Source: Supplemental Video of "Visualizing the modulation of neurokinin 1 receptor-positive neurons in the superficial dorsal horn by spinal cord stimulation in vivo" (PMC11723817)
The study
The authors use in vivo two-photon calcium imaging in isoflurane-anaesthetised mice to test how different spinal cord stimulation (SCS) settings affect superficial dorsal horn neurons expressing the neurokinin 1 receptor (NK1R), in naïve mice and after nerve injury.

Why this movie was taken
It is an example from one NK1R-Cre;GCaMP6s mouse with tibia-sparing nerve injury (SNI-t; imaged about 2 weeks after surgery). GCaMP6s, shown in greyscale, brightens when calcium rises. The lumbar cord (L4–5) is imaged while the hindpaw on the injured side receives electrical test stimulation (3.0 mA, 2.0 ms, 1 Hz, 10 s). SCS (50 Hz, 80% motor threshold, two 10-min sessions) is given through an epidural electrode at L1–2. Printed labels name the stage; the first is "Pre-SCS" and the last "Post-2nd SCS (30 min)". In the methods, each volume has 10 planes and takes 10 s; the playback rate is not stated. No scale bar is visible in the frames seen.

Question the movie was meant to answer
Do the calcium responses of these neurons to hindpaw stimulation differ before and after SCS, and if so, how?

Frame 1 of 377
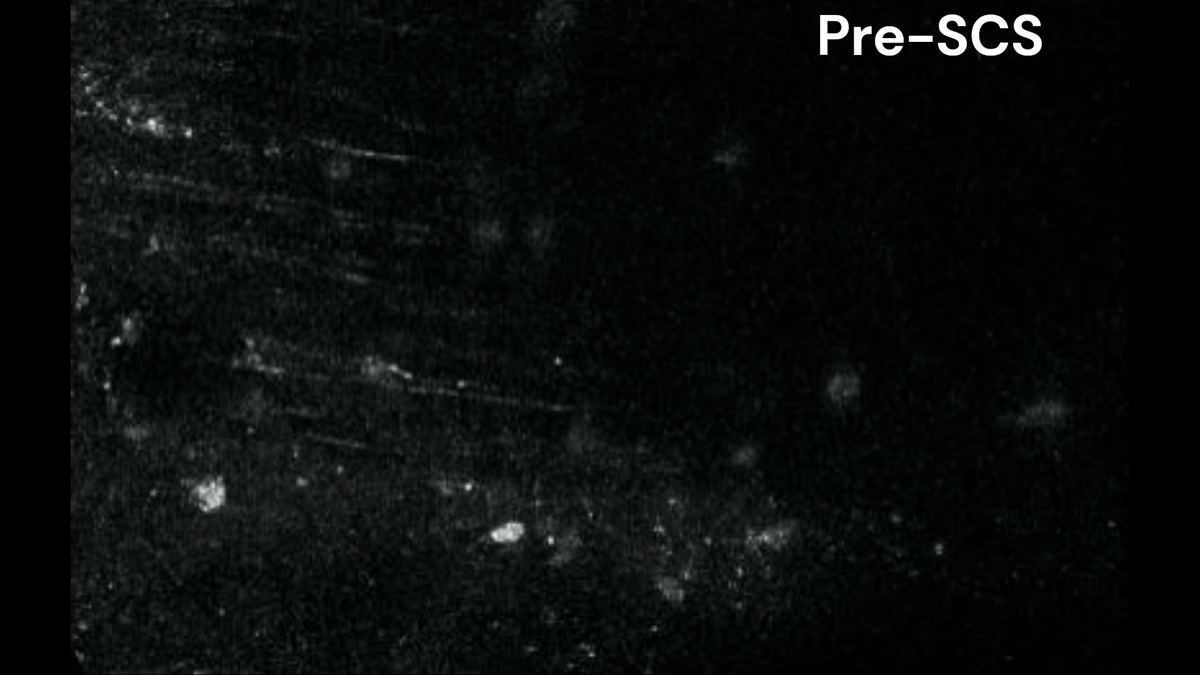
The NK1R neurons of the superficial dorsal horn relay nociceptive input, and this animal's neurons sit in a cord sensitised, presumably, by tibia-sparing nerve injury two weeks earlier. In other work, C and Aδ afferents from the paw release glutamate and substance P here; substance P acts on NK1R, a Gq-coupled receptor that mobilises stored calcium, while depolarisation opens voltage-gated channels. Many lamina I NK1R cells project to the parabrachial area and other brain targets, although NK1R-Cre also captures interneurons. Local inhibitory neurons restrain them, and nerve injury can weaken that restraint. SCS is thought to drive dorsal column Aβ fibres, which may recruit this inhibition; the movie asks whether paw-evoked calcium responses change afterwards.

Before SCS, the population looks largely quiet: two somata are bright, while perhaps a dozen others are only faintly visible. GCaMP6s also fills thin, roughly parallel processes, some beaded, probably dendrites or axons of labelled cells running along one axis. A single frame cannot separate high resting calcium from strong expression or better focus in the two bright cells, nor show whether the paw is being stimulated, so I take this as a provisional baseline.

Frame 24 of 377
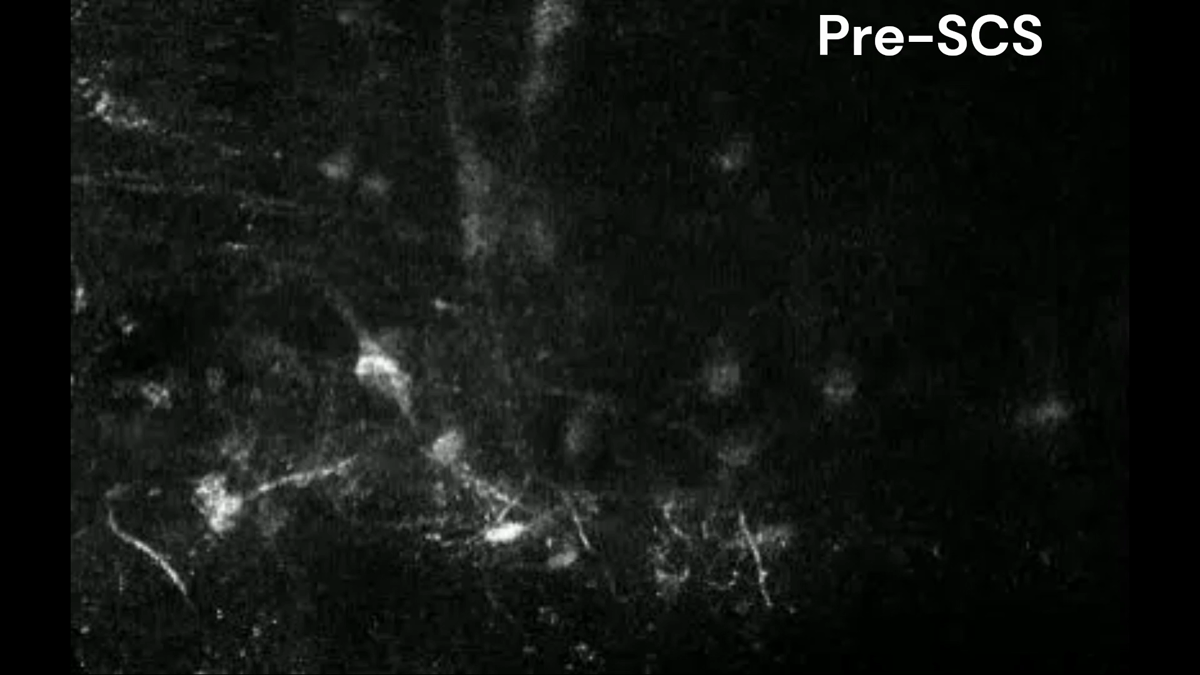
NK1R neurons now activate broadly in one step, most likely because the paw shocks have begun, although nothing marks their onset. After three quiet images with modest drift and flicker, about a third of the tissue becomes brighter than it is at rest. A soma that had been dim lights up as a spindle-shaped cell with a process at each pole, a neighbour below it that had begun to brighten one image earlier rises further, and one of the two initially bright cells now shows a long dendrite. Calcium probably rises here through NMDA receptors and voltage-gated channels as afferent glutamate depolarises the cells, with a possible later contribution from substance P; GCaMP6s cannot separate these sources.

Recruitment reaches well beyond this cluster: a distant pair of somata and another in the dim tissue brighten too, while a few far cells change less or dim. Such unevenness could reflect paw somatotopy or differing afferent input. The cells' steady positions argue against a large sideways shift, but some parallel processes fade as the dendrites appear, so a change in depth may contribute. Those processes do not brighten with the responding cells, so I now favour axons over their dendrites.

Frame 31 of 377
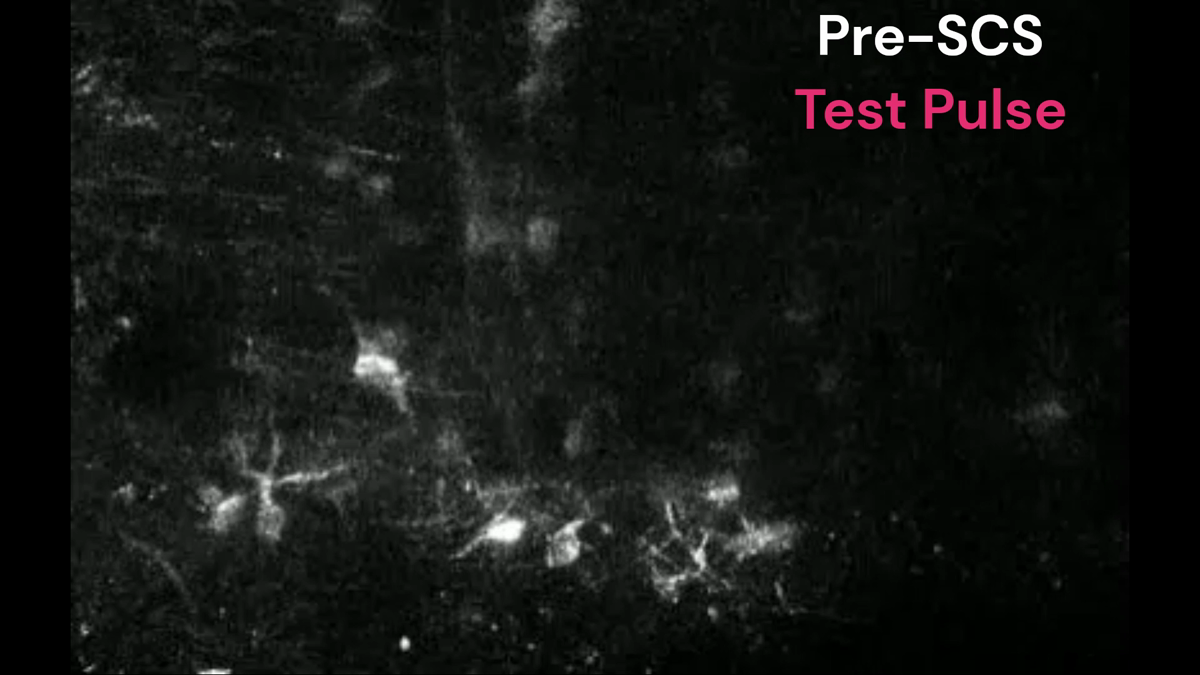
The paw shocks are now marked, and NK1R neurons keep responding as a partly different set of cells lights up, consistent with continued afferent drive. The marker comes on partway through the previous, already bright image, so it lags the picture by less than one image and cannot show that the cells became active before the shocks. In the next step, about as much tissue is bright as before, and the spindle cell holds its level. A cell with several radiating dendrites emerges beside one of the initially bright somata, and the bright neurons and dendrites farther along the same band intensify. The brightening of whole dendritic arbors is what calcium entry during synaptic drive and back-propagating spikes would probably look like.

However, the soma below the spindle-shaped cell, the curved process and several distant somata dim together, and the spindle cell loses part of its processes. Inhibition could lower calcium in some cells, but fading processes alongside newly resolved ones also fit tissue movement in depth, so the change of cast should not be read as a change in drive alone.

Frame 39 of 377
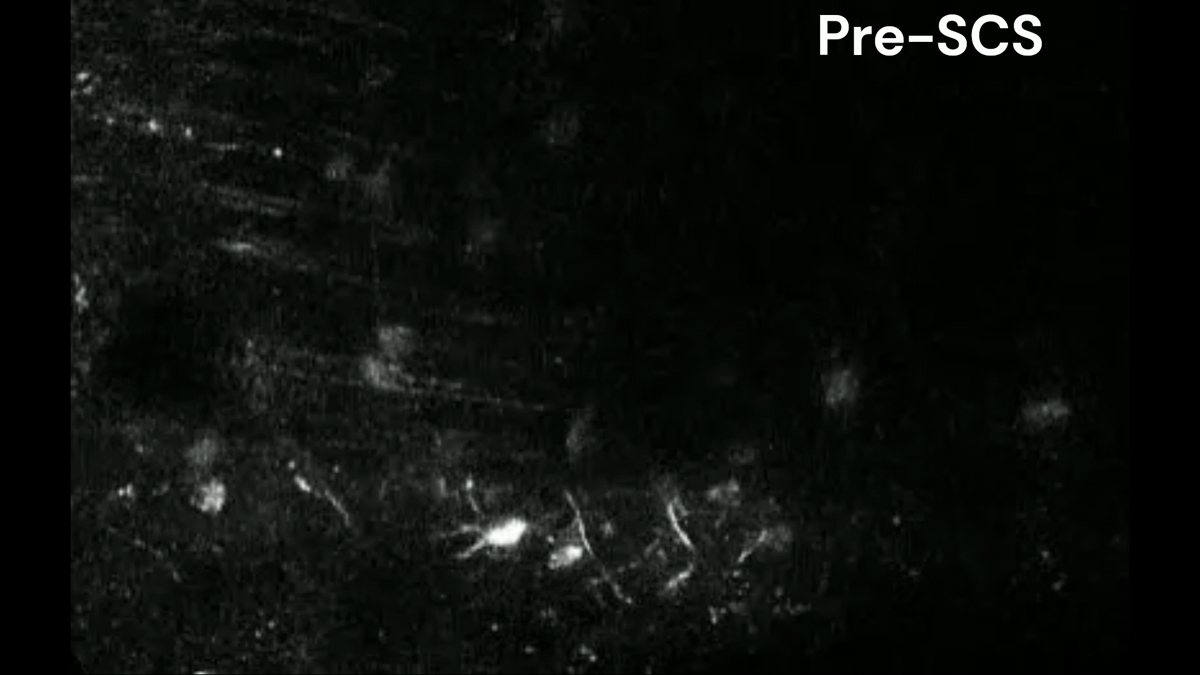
The NK1R population returns to a dimmer, sparser state once the paw shocks end, as expected if afferent drive stops and pumps and exchangers clear the calcium. The label goes off first while the cells stay unchanged, because one image is held on screen; then a single step dims the spindle cell and several distant somata and removes the multipolar cell with its radiating dendrites. The area brighter than at rest falls from about 29% to 5%, so most of the response ends here. That step probably spans a whole 10-s volume, so no decay rate can be read from it.

Falling calcium cannot explain everything. The parallel, beaded processes sharpen again, new thin processes appear within the bright band, and a distant soma brightens, while one strongly bright neuron barely changes. This exchange fits tissue moving in depth, perhaps with a delayed response in the distant cell. The loss of the whole multipolar arbor fits either explanation, because a volume time is probably long enough for dendritic calcium to clear as well.

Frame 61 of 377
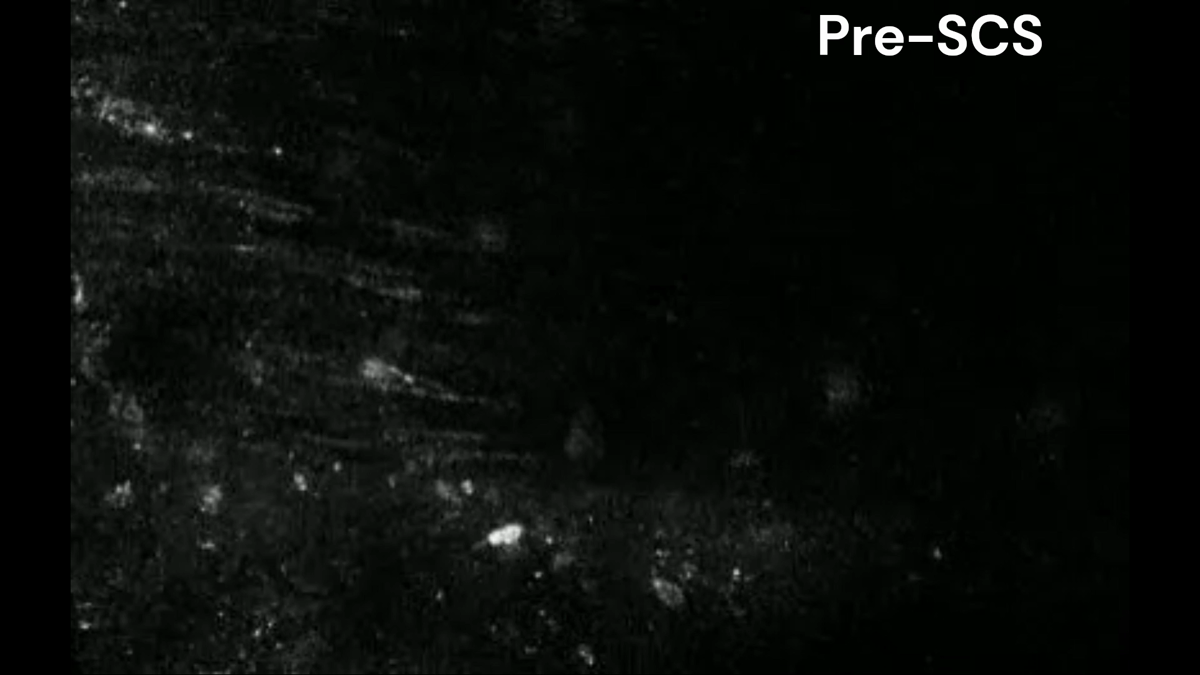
With no paw shocks marked, the NK1R population settles into its quietest state so far, probably because calcium is returning to rest as pumps and exchangers outpace entry. In the first step almost none of the tissue remains brighter than before the shocks, and a neighbouring soma and several sharp processes fade together, as they would if calcium cleared through whole cells. The brightest neuron stays intense after its dendrites vanish, then dims modestly and looks mottled. A soma far along the same band and another out in the dim tissue hold their brightness at first, then fade in a later step. That staggered dimming could reflect different firing or calcium clearance, but each step is too coarse to time.

The parallel fibres then sharpen and a faint, ring-like soma emerges within the band. The ring suggests GCaMP6s excluded from the nucleus in a cell cut near its middle. Cells keep their lateral positions, yet fine structure differs from one resting image to the next, so sampled depth wanders even without shocks. It can blur the response of single cells, but it is unlikely to explain a rise and fall across the field.

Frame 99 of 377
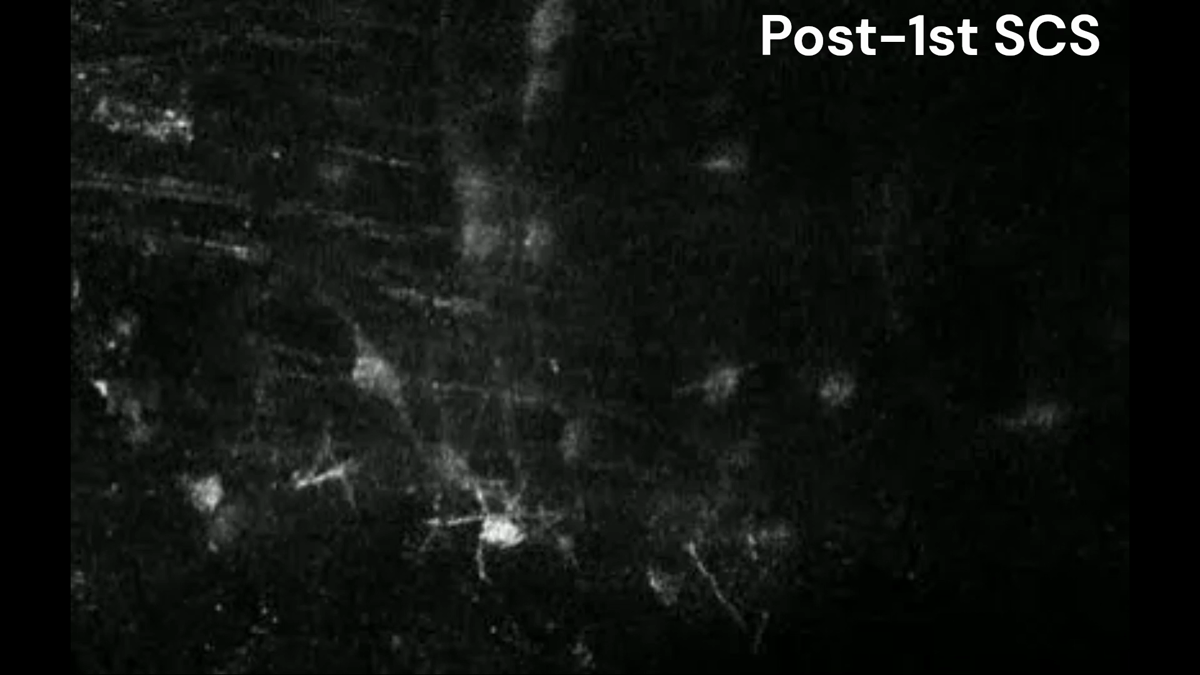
After the first SCS session, which is not shown, the NK1R population starts out quiet and then a large subset activates together, most likely through shared excitatory drive that depolarises the cells and lets calcium in through NMDA receptors and voltage-gated channels. Through the early post-SCS images, somata and parallel fibres stay about as dim as before SCS. Then, within one step, the spindle cell brightens with its oblique processes, the bright soma gains radiating dendrites, other arbors appear, and several distant somata light up. A triangular soma that was already bright barely changes, so recruitment is selective.

Many parallel fibres stay in view while these arbors appear, so depth change alone is a poor explanation and a genuine calcium rise is likelier. Blurred bands crossing the fibres may be out-of-focus processes. No shock label is shown, but the rise falls on the fourth image of its recording, exactly as before SCS, which favours a paw response with a late marker. About 19% of the tissue brightens, against 32% in the matching image before SCS. SCS has therefore not silenced these neurons, though fewer seem to respond.

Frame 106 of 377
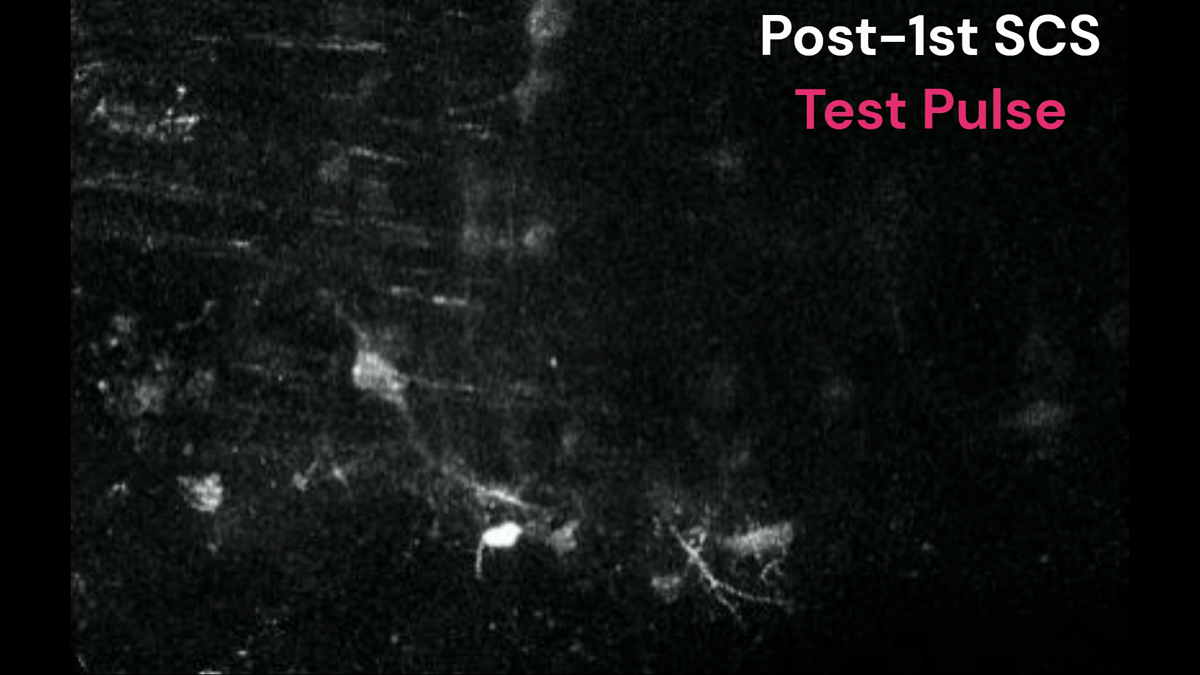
With the paw shocks now marked after the first SCS session, a few NK1R neurons reach higher calcium while others fall back, so afferent drive still reaches part of this population. The cells do not change when the marker appears; then, in one step under it, the brightest soma intensifies into a smooth, near-saturated body, the spindle cell brightens, and a branched arbor and adjacent elongated soma stand out farther along the band. The smooth soma suggests calcium entry during repeated firing, although GCaMP6s brightness cannot count spikes.

Two distant somata dim, the multipolar cell fades, and the brightest soma loses most of its radiating dendrites while brightening. Local inhibition could quiet the distant cells, but dendrites disappearing from a brighter soma, alongside sharp parallel fibres, fit a change in sampled depth.

The field lies almost exactly where it did before SCS and its resting brightness is similar, so the two trials can be compared. The field-wide rise is about a quarter smaller than before SCS and matched sites brighten by roughly 30% less on average. SCS could have caused this, but so could depth or trial-to-trial change.

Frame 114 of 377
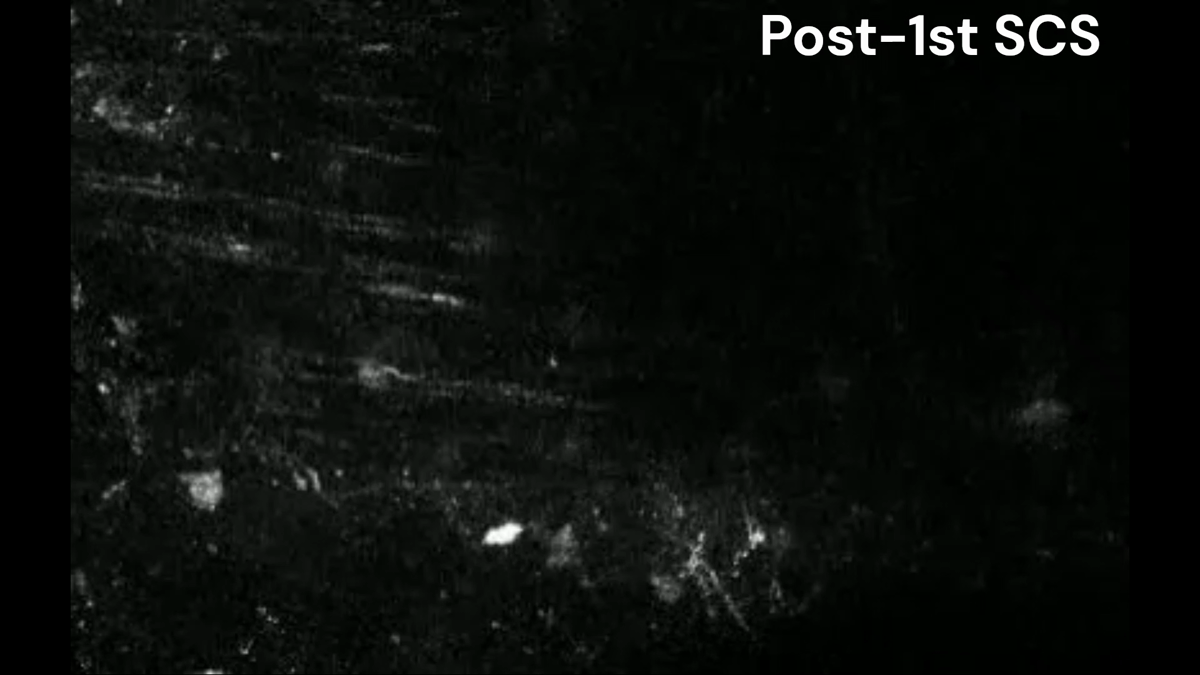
The NK1R population falls back toward rest after the paw shocks, probably because afferent glutamate release stops and pumps and exchangers clear calcium. The cells stay unchanged as the marker goes off; then, by the next distinct image, the spindle cell shrinks to a faint remnant without its oblique processes, the paired somata and others in the dim tissue fade, and the haze between cells drops. The outermost soma holds its brightness. The brightest soma stays near saturation but loses its curved process, so its calcium may remain high, or its expression is simply strong.

The parallel fibres remain sharp as the cells fade, and the arbor farther along the band changes shape, so sampled depth still contributes. Brightening in the fourth image and decline in the sixth has now occurred in both trials. A stimulus-linked response with a slightly late label is therefore much likelier than spontaneous activity. The population recovers after SCS, but a coarse image series gives no decay rate to compare with the trial before it.

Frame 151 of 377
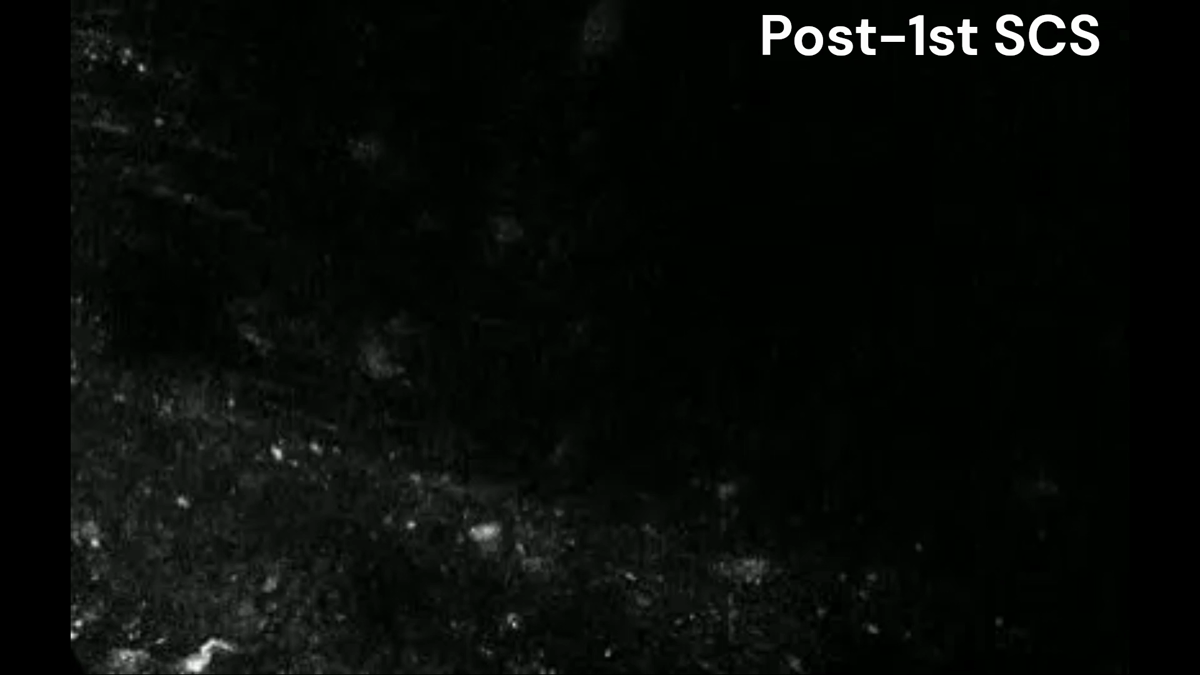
The NK1R neurons first continue toward rest, probably as pumps and exchangers clear calcium left from the paw shocks. The branched arbor farther along the band thins and then disappears, and the outermost soma fades, while the triangular soma holds steady. The brightest soma loses only part of its signal, so strong expression or high resting calcium now seems likelier than a lingering response. A distant soma brightens and then fades, perhaps from a brief spontaneous or delayed calcium rise, although parallel fibres also swap in and out, so sampled depth still varies.

The final step is different. The cells as a group turn by about 7°, the triangular soma and most parallel fibres vanish, the brightest soma dims, and a granular haze, a thick curved edge structure and faint new somata appear. Calcium cannot rotate a field, and ten images of this recording have already played, so a new recording has most likely begun with the cord repositioned and sampled at a somewhat different depth or tilt. This abrupt loss should not be read as SCS inhibition. Allowing for the turn, many of the same cells can still be recognised.

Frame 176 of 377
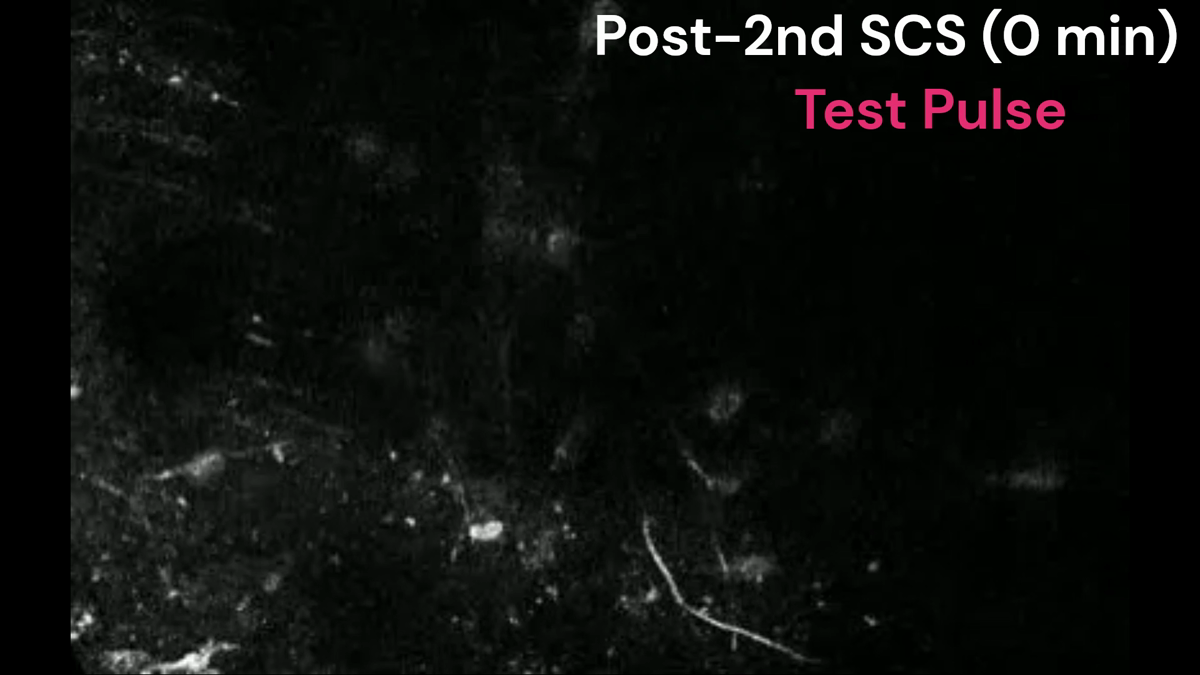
Paw-evoked drive probably still reaches some NK1R neurons immediately after the second SCS session. At first the cells stay mostly dim, with modest changes in haze, fine processes and a few somata. By the image carrying the shock marker, a spindle-shaped soma in the bright band gains signal with processes at both poles, the brightest soma gains intensity and thin dendrites, and a ring-like soma and the elongated outermost cell stand out. This band spindle cell is not the spindle cell of the first two recordings, which lies deeper in the dim tissue and stays faint; it sits close to where the triangular soma was and may be that cell cut differently. A long, smooth process, probably a dendrite with no visible soma, also appears, as expected if calcium enters through channels opened by synaptic depolarisation.

The rise again falls on the fourth image of its recording. It covers only about 5% of the tissue, against 32% and 19% in the matching images of the earlier trials. SCS has not abolished responsiveness, but the turned, differently sampled view makes this drop hard to attribute to it.

The abrupt change last time was the switch to this recording, because that same image carries on unchanged under the new stage label.

